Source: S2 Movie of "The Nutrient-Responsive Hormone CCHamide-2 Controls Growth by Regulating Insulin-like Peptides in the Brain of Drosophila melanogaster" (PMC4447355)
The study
The authors ask what CCHa2 and its G protein-coupled receptor, CCHa2-R, do in larval growth and in the insulin-producing cells (IPCs), which lie in bilateral clusters in the anteromedial brain.

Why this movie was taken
It is one of a set of live recordings of brains exposed to peptides. A late-third-instar brain, homozygous for the putative null allele CCHa2-R TAL-34, was dissected in PBS, with ring gland and imaginal discs removed, and tethered in a dish. dilp2-GAL4 drives the calcium sensor GCaMP6s in the IPCs (brighter when calcium rises). Synthetic CCHa2 was pipetted into the bath (final 10^-9 M). Other movies show wild-type brains given CCHa2, ghrelin or nociceptin. Single panel, spinning disc confocal, 20x objective; colours appear to be a pseudocolour intensity scale (dark blue low, magenta to white higher). Images were acquired at 250 ms per frame, but the interval between movie frames, the moment of peptide addition and the scale are not given.

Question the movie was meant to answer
Does the GCaMP6s signal in the IPCs of this mutant brain change or stay the same when CCHa2 is added, and if it changes, when and where?

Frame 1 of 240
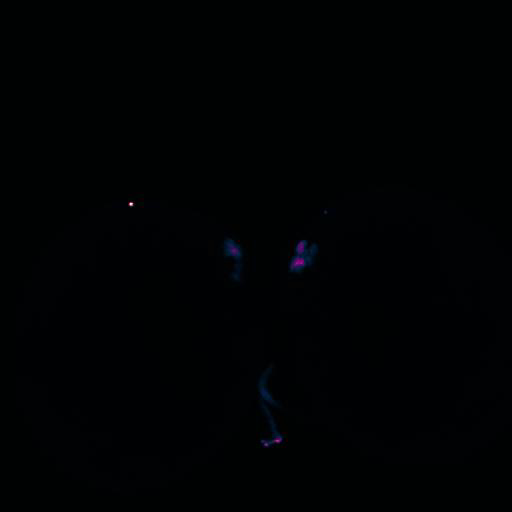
The insulin-producing cells (IPCs) are neurosecretory neurons whose bodies sit in two clusters either side of the brain midline. In intact larvae they send axons to the heart and ring gland, where they release insulin-like peptides into the blood to promote growth. From other work, CCHa2 is thought to report nutrition to the brain, but its main larval source is disputed: one group reported fat body, while another found mostly gut, some brain and almost no fat body expression (PMC4500396). Its receptor, a GPCR, would probably raise IPC calcium through Gq and release from internal stores, favouring secretion. This brain carries a putative null receptor allele, so adding CCHa2 tests whether any IPC calcium response depends on that receptor; a response here would point to another receptor or to a handling effect.

At the start, GCaMP6s reports a low, uneven signal: two cell bodies in one cluster are clearly brighter than their neighbours, while the opposite cluster is dimmer with one modest peak. Thin processes, probably IPC neurites, run away from the clusters and end in brighter spots that may be varicosities or severed tips, since the ring gland was removed. Resting calcium, sensor expression and focal depth could each explain the differences between cells, so this single frame gives only a baseline for comparison, and whether peptide is already present is unknown.

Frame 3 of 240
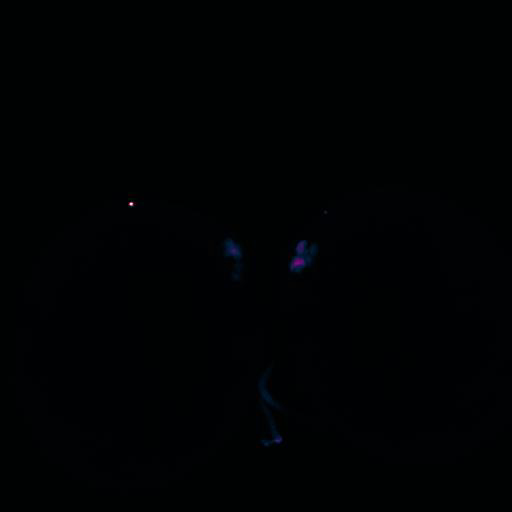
The IPCs are losing GCaMP6s signal rather than gaining it, so nothing here looks like a peptide-evoked calcium rise. The fall is stepwise over three frames and strongest at the distal endings, where the bright spots drop towards the level of the neurites. The neurites, the dimmer cluster and one of the two bright cell bodies fade more modestly, while the brightest cell body changes least.

One reading is that calcium is settling after activity that began before recording. Thin endings have much membrane for their volume, so pumps and exchangers would clear calcium there faster than in a cell body, and GCaMP6s itself releases calcium slowly. Spontaneous firing is known in IPCs from other work. However, a fall shared by both clusters and the neurites at the start of recording could equally be early bleaching or a small focus shift. For now this is a drifting baseline, and it does not yet test the receptor's role.

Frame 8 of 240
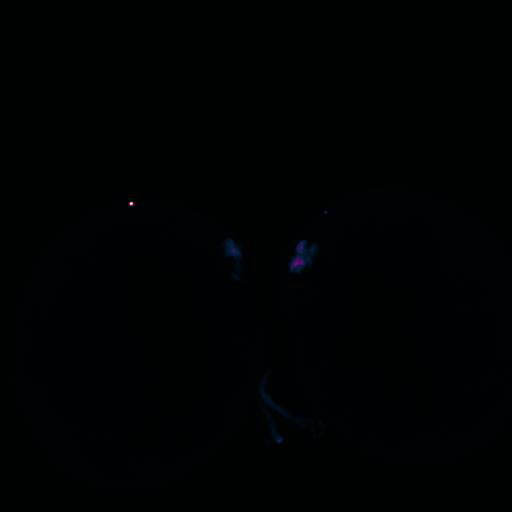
The IPCs still show no calcium rise. Their cell bodies keep their ranking and dim only slightly, the brightest cell barely and the opposite cluster a little more. The larger change is in the neurites, where one process becomes visible over a longer distal stretch, gradually from about frame 5, while its upper end and the short side branch by the bright ending fade away.

Axon growth or a travelling calcium wave is unlikely, because the newly visible stretch is no brighter than the rest and the cell bodies do not lead it. Loss at one end with gain at the other fits a severed, flexible axon bundle tilting through the thin confocal plane, perhaps as the bath settles or is disturbed. This weakens my earlier suggestion that fast calcium clearance dimmed the endings; focus now seems the likelier cause. The cell bodies are therefore the safer readout of any CCHa2 response, and they remain near baseline.

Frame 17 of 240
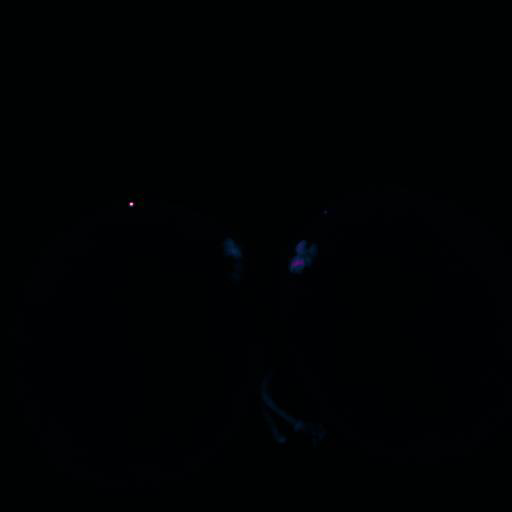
The IPCs continue to lose GCaMP6s signal slowly, with no cell showing the abrupt rise expected if CCHa2 were mobilising calcium. The dimmer cluster loses its one modest peak by about frame 11 and does not regain it. In the brightest cell the high-signal area shrinks to a narrow band, while its neighbour dims only a little. A gradual decline in both clusters fits bleaching, focus drift or slowly settling resting calcium, and these cannot yet be separated.

The one local gain is in the longer neurite, where a swelling emerges from about frame 11 and sharpens by frame 17, with faint finer processes beyond it. It is probably a varicosity or branch point, where IPC axons could store peptide vesicles. Meanwhile the ending of the sister branch dims and shifts slightly sideways. This opposite change, with no rise in the cell bodies, again favours the bundle moving through focus, although a small local calcium rise in the swelling cannot be excluded.

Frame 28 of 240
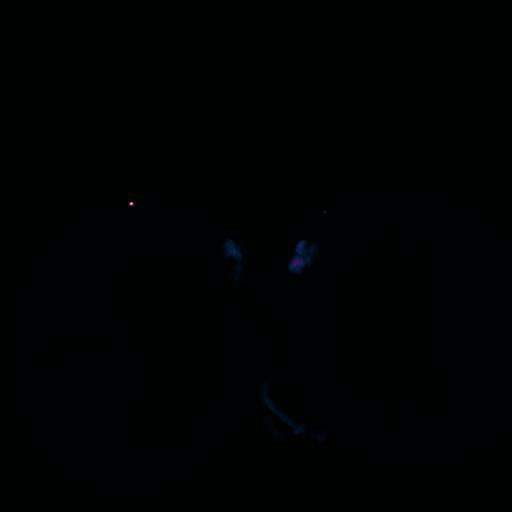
The IPCs remain near baseline, with no sustained or shared calcium rise that would suggest a response to CCHa2. In the brightest cell, the high GCaMP6s signal spreads modestly from its narrow band until about frame 24, then fades below its starting level by frame 28. Its neighbour and the opposite cluster barely change, so the fluctuation is confined to one cell. It could be weak spontaneous activity, which IPCs show in other work, or that cell body shifting slightly in depth; it is too small to call a calcium transient.

The shorter neurite fades progressively until its ending is almost lost, and the fine processes beyond the longer neurite also weaken. The longer neurite persists, but its swelling moves slightly and loses definition. Displacement together with selective loss again points to the bundle moving through focus. Uniform bleaching, which I considered earlier, does not explain this well, because the dimmer cluster now holds steady.

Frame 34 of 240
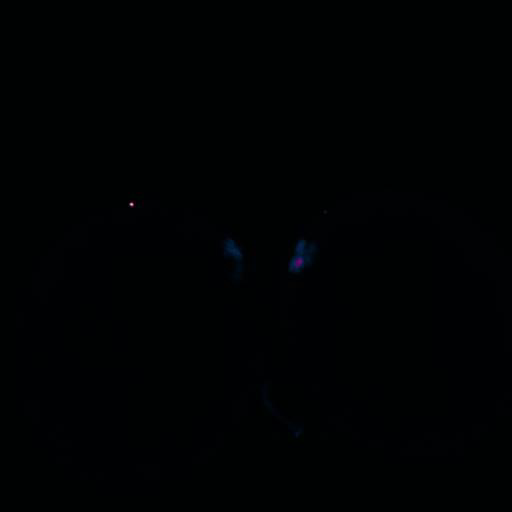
The IPCs still show no shared calcium rise, although the brightest cell changes abruptly after holding steady for several frames. Through frame 32 its GCaMP6s signal stays in a band across the cell body; at frames 33 and 34 it gathers into a smaller, stronger spot nearer the cluster's dimmer cells. The neighbouring bright cell dims, and the opposite cluster gains only a faint peak at frame 33 that is gone by frame 34.

A calcium transient in this one cell is possible, but calcium alone would not readily reshape the cluster's outline, as happens in the same two frames. The longer neurite holds until frame 33 and then almost vanishes in one frame, too fast for bleaching and probably for GCaMP6s decay. A sudden small movement through focus best explains both, perhaps from disturbance of the bath. Pipetting could cause that, but the moment of CCHa2 addition remains unknown, so the receptor's role is still untested.

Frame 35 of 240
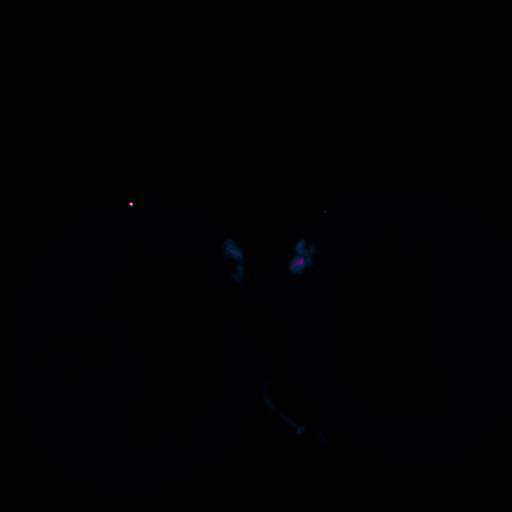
The IPCs partly return towards their earlier pattern within one frame, so the abrupt reshaping at frames 33 and 34 did not last. In the brightest cell, the compact GCaMP6s peak spreads back into a broader band, but the cell's overall signal hardly falls and stays slightly above its level at frame 32. The neighbouring cell body stays at about the same level. In the opposite cluster, the faint lower cells brighten to clearly above their levels before the jump, without any strong peak. A distal neurite and its ending also become clearer.

The brightest cell is redistributed rather than dimmed while the neurite and the opposite cluster's lower cells recover, and no change spreads in order along the axons, which does not fit a travelling calcium wave. Slight movement through focus remains plausible, but block-edged video compression could also redraw such weak signals between frames. That weakens my earlier link to bath disturbance, so frame 34 should not be used to mark peptide addition. The clusters are still near baseline, and receptor dependence remains untested.

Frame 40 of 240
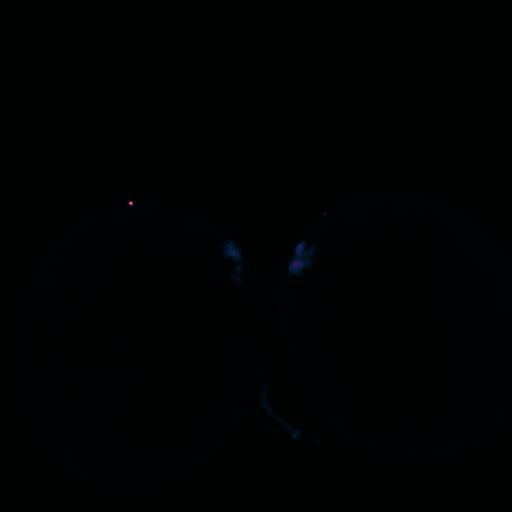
The IPCs still give no sustained calcium rise, although the opposite cluster brightens together for a moment. Its lowest cell jumps to about twice its recent level at frames 37 and 38, and its upper cell regains a weak peak. By frame 40 the upper cell is back near its earlier level and the lowest cell has lost most of its gain, while the middle cell stays clearer than before. The brightest cell of the other cluster loses GCaMP6s signal gradually over the same frames, and its neighbour gains slightly. A response to CCHa2 through any receptor would probably lift cells in both clusters and last longer than this.

The distal neurite does the reverse, nearly disappearing at frame 38 and returning clearer by frame 40, while the opposite cluster fades. Calcium clearance and refilling in a severed process could look like this, but the brighter cluster and the neurite's ending also shift slightly. The tethered brain is therefore probably moving or tilting a little, taking different parts through focus. This makes real movement more likely than my compression explanation for the earlier neurite loss, although compression may still contribute. The receptor's role remains untested.

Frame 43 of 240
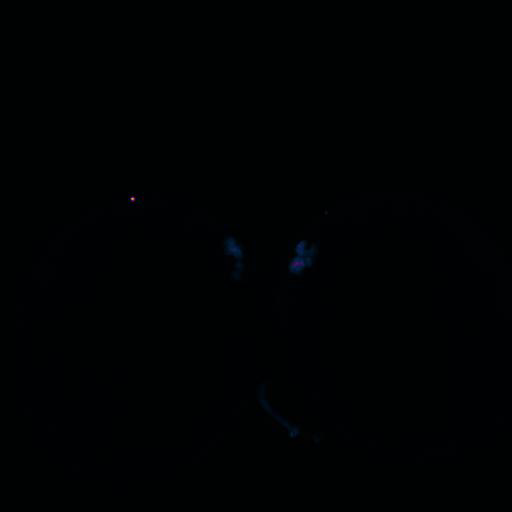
The whole brain explant is turning slightly in its tether, and the IPCs still show no calcium rise. The opposite cluster moves toward the anterior edge more than the brighter cluster does, while the distal neurite's ending swings back toward the other side, as a roughly rigid rotation would produce. Most of the shift comes by frame 41 and it has nearly stopped by frame 43, so the brain probably slips and resettles. This firms up the movement suggested in my last note, although turning in the plane does not itself show a change in depth.

GCaMP6s stays near baseline throughout. The opposite cluster's upper cell and the brightest cell's neighbour dim slightly. In the brightest cell, the signal holds steady until frame 42, then narrows to a band in one frame, after the turning has slowed. Redistribution without a clear overall gain probably reflects a small depth change or compression rather than store release, and receptor dependence remains untested.

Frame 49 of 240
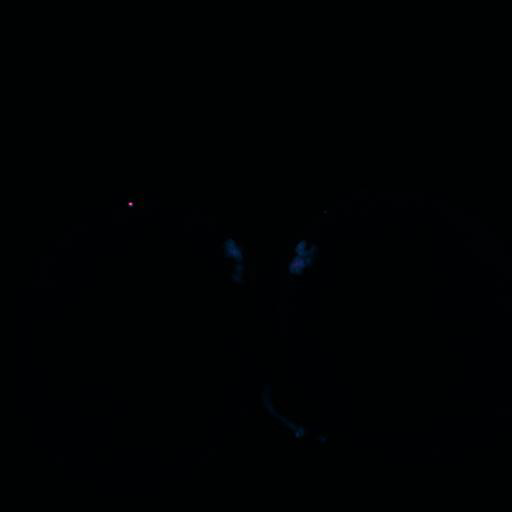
The mutant brain rocks back the way it came, and its IPCs again show no calcium rise. Between frames 44 and 45 the opposite cluster drops away from the anterior edge while the distal neurite's ending swings the other way, and the brighter cluster hardly shifts. The explant therefore turns almost rigidly about a point near that cluster, then holds still. This corrects my idea that the brain had slipped and resettled: it is loose enough to rock, probably with bath flow or vibration.

In the brightest cell, the GCaMP6s band has already spread by frame 44, before the turn, then weakens gradually to frame 49. Its neighbour and the opposite cluster stay about level, so neither a shared response nor store release is evident. Slow settling of resting calcium in that one cell or a slight depth change could explain the fade. A faint spot beyond the neurite's ending is clearer at frame 49, probably from focus. Peptide addition remains unmarked.

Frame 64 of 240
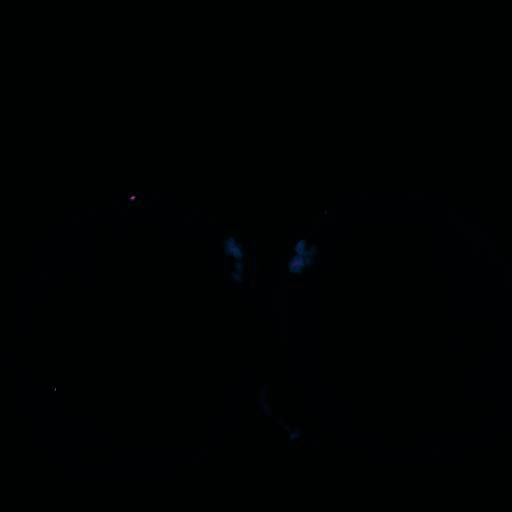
The IPCs stay near resting calcium, with no shared rise to suggest that the mutant cells are responding to CCHa2. In the brightest cell, GCaMP6s dips slightly around frame 57 and recovers by frame 59, while its neighbour and the opposite cluster's upper cell stay about level until a slight dimming by frame 64. That is within the earlier flicker. The one gain is in the opposite cluster's lowest cell, which becomes gradually clearer by about a quarter and stays so, probably because the settling brain brings it closer to focus.

The distal neurite changes most: it stays continuous through frame 54, dims at frame 57, then breaks into faint segments by frame 64, and the spot beyond its ending is lost. The explant rocks one way by frame 54, back by about frame 59 and over again by frame 64, yet the neurite is clear at frame 54 and faint at frame 64 in similar orientations. In-plane rocking therefore does not explain the fade. Slow sinking of the loose bundle out of focus probably does, although falling calcium in the process remains possible. Neither would indicate receptor activation, and peptide addition is still unmarked.

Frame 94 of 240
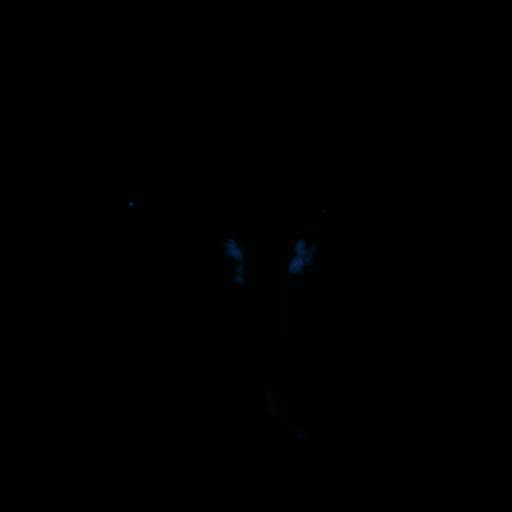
The IPC cell bodies again hold near resting calcium, so nothing yet suggests that these mutant cells are responding to CCHa2. The brightest cell's GCaMP6s peak looks weaker at frame 69 and compact again at frame 89, but these swings are only a few per cent and the pseudocolour step exaggerates them. Its neighbour loses nearly a tenth of its signal, and the opposite cluster's lower cells become slightly clearer, so the cells do not change together.

The explant rocks back by frame 66 and then stays almost still, yet the distal neurite and its ending keep fading and are nearly lost by frame 94. A very bright isolated spot at the edge of the hemisphere beyond the opposite cluster, which moves with the brain, falls to about a third of its frame 64 brightness. The faint glow of the hemisphere tissue weakens too. Dimming this widespread suggests that bleaching contributes, alongside the drift through focus that I suggested for the neurite. The spot's identity is uncertain, and it may be an autofluorescent particle rather than an IPC process. Falling calcium in severed processes remains possible. None of this marks peptide addition.

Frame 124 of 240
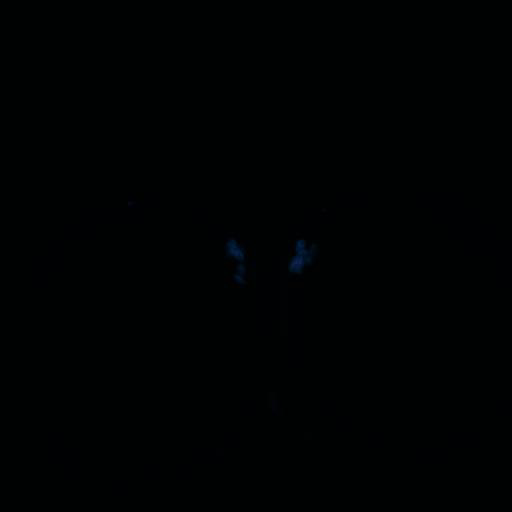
The IPC cell bodies hold near resting calcium as the movie passes its midpoint, with no shared GCaMP6s rise that would suggest these mutant cells respond to CCHa2. The brightest cell keeps a weak, slightly fluctuating band and the opposite cluster stays about level, while the brightest cell's neighbour continues its slow decline by a few per cent. This lack of response is what losing the receptor would predict if peptide is already present, but its addition is still unmarked.

The peripheral structures keep fading. The neurite's distal ending is almost lost by about frame 114, leaving only a faint stretch of the process, while the isolated spot beyond the opposite cluster dims steadily until nearly gone by frame 124. That spot began as the brightest object in the field, far brighter than any IPC, and has fallen much further than the cell bodies, so it does not follow IPC calcium. A bleaching autofluorescent particle is a likely explanation. The hemisphere tissue also continues to dim, which fits bleaching, while the neurites may fade through both bleaching and slow loss of focus. Local calcium decline in them is still possible.

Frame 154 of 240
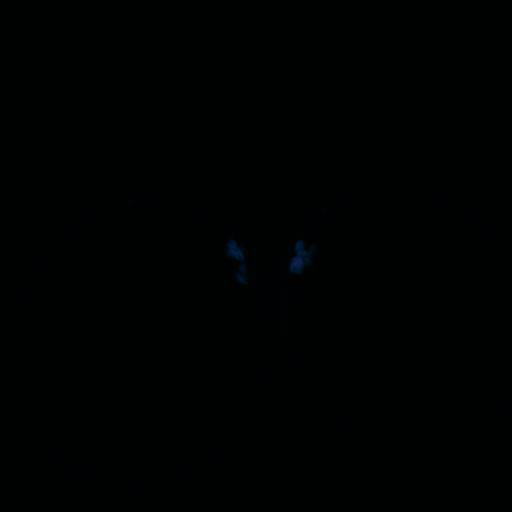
The IPC cell bodies stay near resting calcium through this interval, and neither cluster shows the sustained, shared GCaMP6s rise that a response to CCHa2 would be expected to give. The brightest cell keeps a weak peak that dips around frame 149 and returns by frame 154, within its earlier flicker. Its neighbour and the opposite cluster's upper cell stay about level. The opposite cluster's lowest cell shifts slightly away from the upper one from about frame 149 without brightening, so a small tilt or relaxation of the explant is likelier than a calcium change.

The last stretch of the distal neurite disappears by about frame 144, and the isolated spot beyond the opposite cluster is now barely detectable. The processes can therefore no longer report local calcium, and only the cell bodies remain informative. Their steadiness fits loss of receptor signalling, but without a marked addition or a later positive response it cannot by itself prove that the cells were challenged and able to respond.

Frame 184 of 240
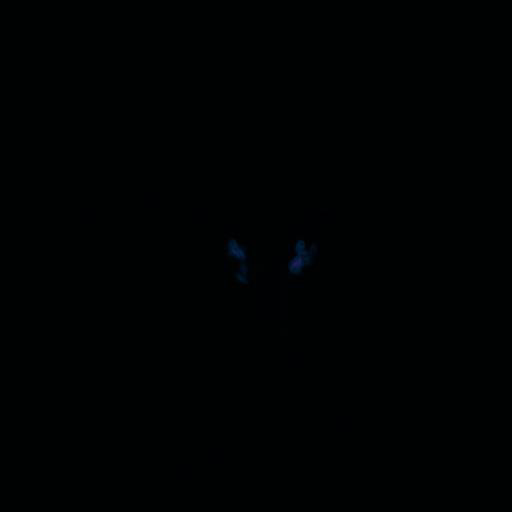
The IPC cell bodies remain near resting calcium, and neither cluster gives a strong, shared GCaMP6s rise that would suggest CCHa2 is activating these mutant cells. The brightest cell fluctuates by several per cent: its peak is weak at frame 159, slightly stronger by frame 169, and compact and stronger at frame 179, with a little less at frame 184. The opposite cluster's upper cell also edges upward by a few per cent. The brightest cell's neighbour and the opposite cluster's lower cells stay about level.

The small rise in the brightest cell could be weak spontaneous calcium activity, which adult IPCs show as a variable baseline firing rate (PMC11778929), but the surrounding cell body barely brightens with it. The opposite cluster is also creeping towards the midline, so slow relaxation of the brain could change the depth of either cell. A rise in these cells argues against severe bleaching there, although it does not show that they could respond to a stimulus. The lack of a strong response still fits receptor loss, with peptide addition unmarked.

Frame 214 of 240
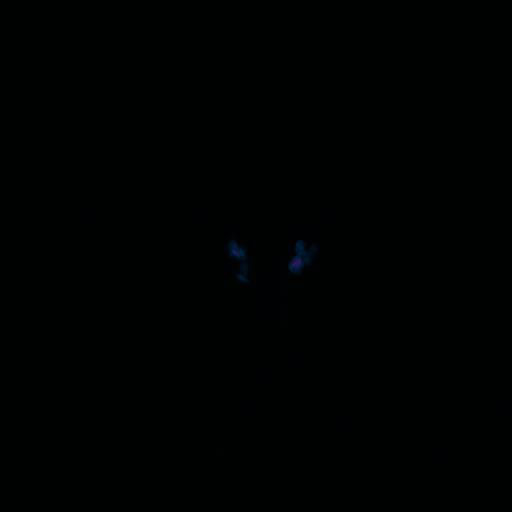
The IPCs stay low, but a slow, modest GCaMP6s gain is now appearing in cells of both clusters, the first late change that is not confined to one or two cells. In the brightest cell the peak weakens slightly by frame 189, flickers, and is broader and stronger at frame 214, about a tenth above frame 184. The opposite cluster's upper cell gains a similar amount and forms a small peak by frame 214, and its lowest cell gains slightly more, although it remains dim. The brightest cell's neighbour barely changes.

A weak calcium rise in several IPCs is possible, either spontaneous or through a receptor other than CCHa2-R. However, the opposite cluster continues to creep towards the midline and the upper cell's outline changes along with its peak, so a slow change in depth could lift several cells together. Bleaching would lower the signal instead. A strong CCHa2 response would probably recruit the neighbour and rise much further, so for now the result still fits receptor loss, with peptide addition unmarked.

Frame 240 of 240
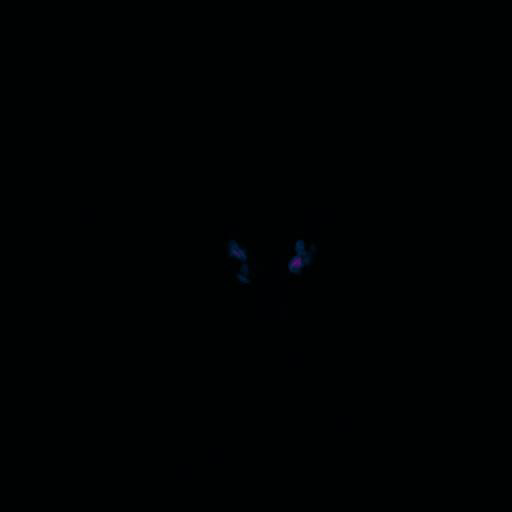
The movie ends without the strong IPC calcium rise expected from effective CCHa2 signalling, but cells in both clusters climb modestly. In the brightest cell, GCaMP6s dips at frame 218, grows to about frame 227, slips at frame 231, then rises in the last few frames to its highest level of this late phase, still well below frame 1. The opposite cluster's upper cell reaches a small plateau by about frame 231, its middle and lowest cells and a dim cell beside the brightest one gain slightly, and the brightest cell's neighbour rises by less than a tenth.

The gain is therefore shared but very uneven and small. In the companion recording of a wild-type brain given CCHa2, both clusters climb until much of each is white at the top of the display scale and stay high to the end, so the mutant response, if it is one, is far weaker. A late calcium rise through spontaneous entry or another receptor cannot be excluded. Slow deformation of the brain is an alternative, because the clusters have drawn together by roughly 7 per cent of their spacing since about frame 94. Overall, the result fits a need for CCHa2-R in a strong response, but this recording marks no addition and includes no positive control for these cells.

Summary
The IPCs are neurosecretory neurons that, in intact larvae, send axons to the heart and ring gland and release insulin-like peptides that promote growth. CCHa2, whose main larval source is disputed between gut and fat body (PMC4500396), would probably raise IPC calcium through its G protein-coupled receptor. This brain carries a putative null receptor allele.

GCaMP6s was highest at frame 1 and fell fastest over frames 1–3, most at the neurite endings. The brighter cluster kept declining to about frame 60 and the brightest cell's neighbour to about frame 140, while the opposite cluster's upper cell levelled off by about frame 20, apart from brief brightening of its cells around frames 35–38. The explant rocked between frames 41 and 66, and the neurites faded until lost by about frame 144 as the surrounding tissue also dimmed, so bleaching and loss of focus probably both contributed. From about frame 170 cells in both clusters rose slowly and unevenly to frame 240. The brightest cell gained most but recovered only about half of its earlier loss, and its neighbour gained about a tenth. The clusters drew slightly closer together over the same period.

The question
The IPCs show no strong, sustained GCaMP6s rise at any time, so the signal essentially does not respond as effective CCHa2 signalling would predict. It changes by an early fall, small flicker, and a modest late gain in several cells of both clusters (about frames 170–240), clearest in the brightest cell. Frames 43, 124 and 240 show most cell bodies staying low.

In the companion wild-type recording with CCHa2, one cluster climbs from early on, and both are largely white at the top of the display scale from about frame 130 and stay high. A wild-type brain given nociceptin only declines. The contrast supports a need for CCHa2-R in the strong response. The answer remains partial, because peptide addition is unmarked, focus and position drift, only one brain of each kind is compared, and no later stimulus shows that these mutant cells could respond.

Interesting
First, the late rise is shared by cells in both clusters but very unequal, strongest in one IPC and weakest in its touching neighbour. A wild-type brain given ghrelin also climbs late, by roughly twofold in one cluster, so a late onset alone does not rule out a real calcium change. Weak activation through another receptor, spontaneous activity or slow deformation of the brain could each explain it, and I have low confidence in any one. Volumetric imaging with a calcium-insensitive red reference, with and without peptide and tetrodotoxin, would test it.

Second, the cell bodies begin with higher signal that soon falls. The three wild-type recordings also start with a fall in at least one cluster, so this is probably a general effect of starting to record, such as bleaching, a response to the light or recovery from handling, and not a feature of the mutant. Varying the rest before imaging and the light dose, alongside a reference fluorophore, would separate these.

Third, the neurite endings start bright and fade while cell bodies persist. Severed terminals may hold high calcium after injury, although bleaching and loss of focus are likelier. The isolated bright spot at the hemisphere edge probably has a different origin: similar spots fade in other brains, even while their IPCs brighten, as a bleaching autofluorescent particle would. Imaging brains with the ring gland attached, followed by Dilp2 staining, would test both.

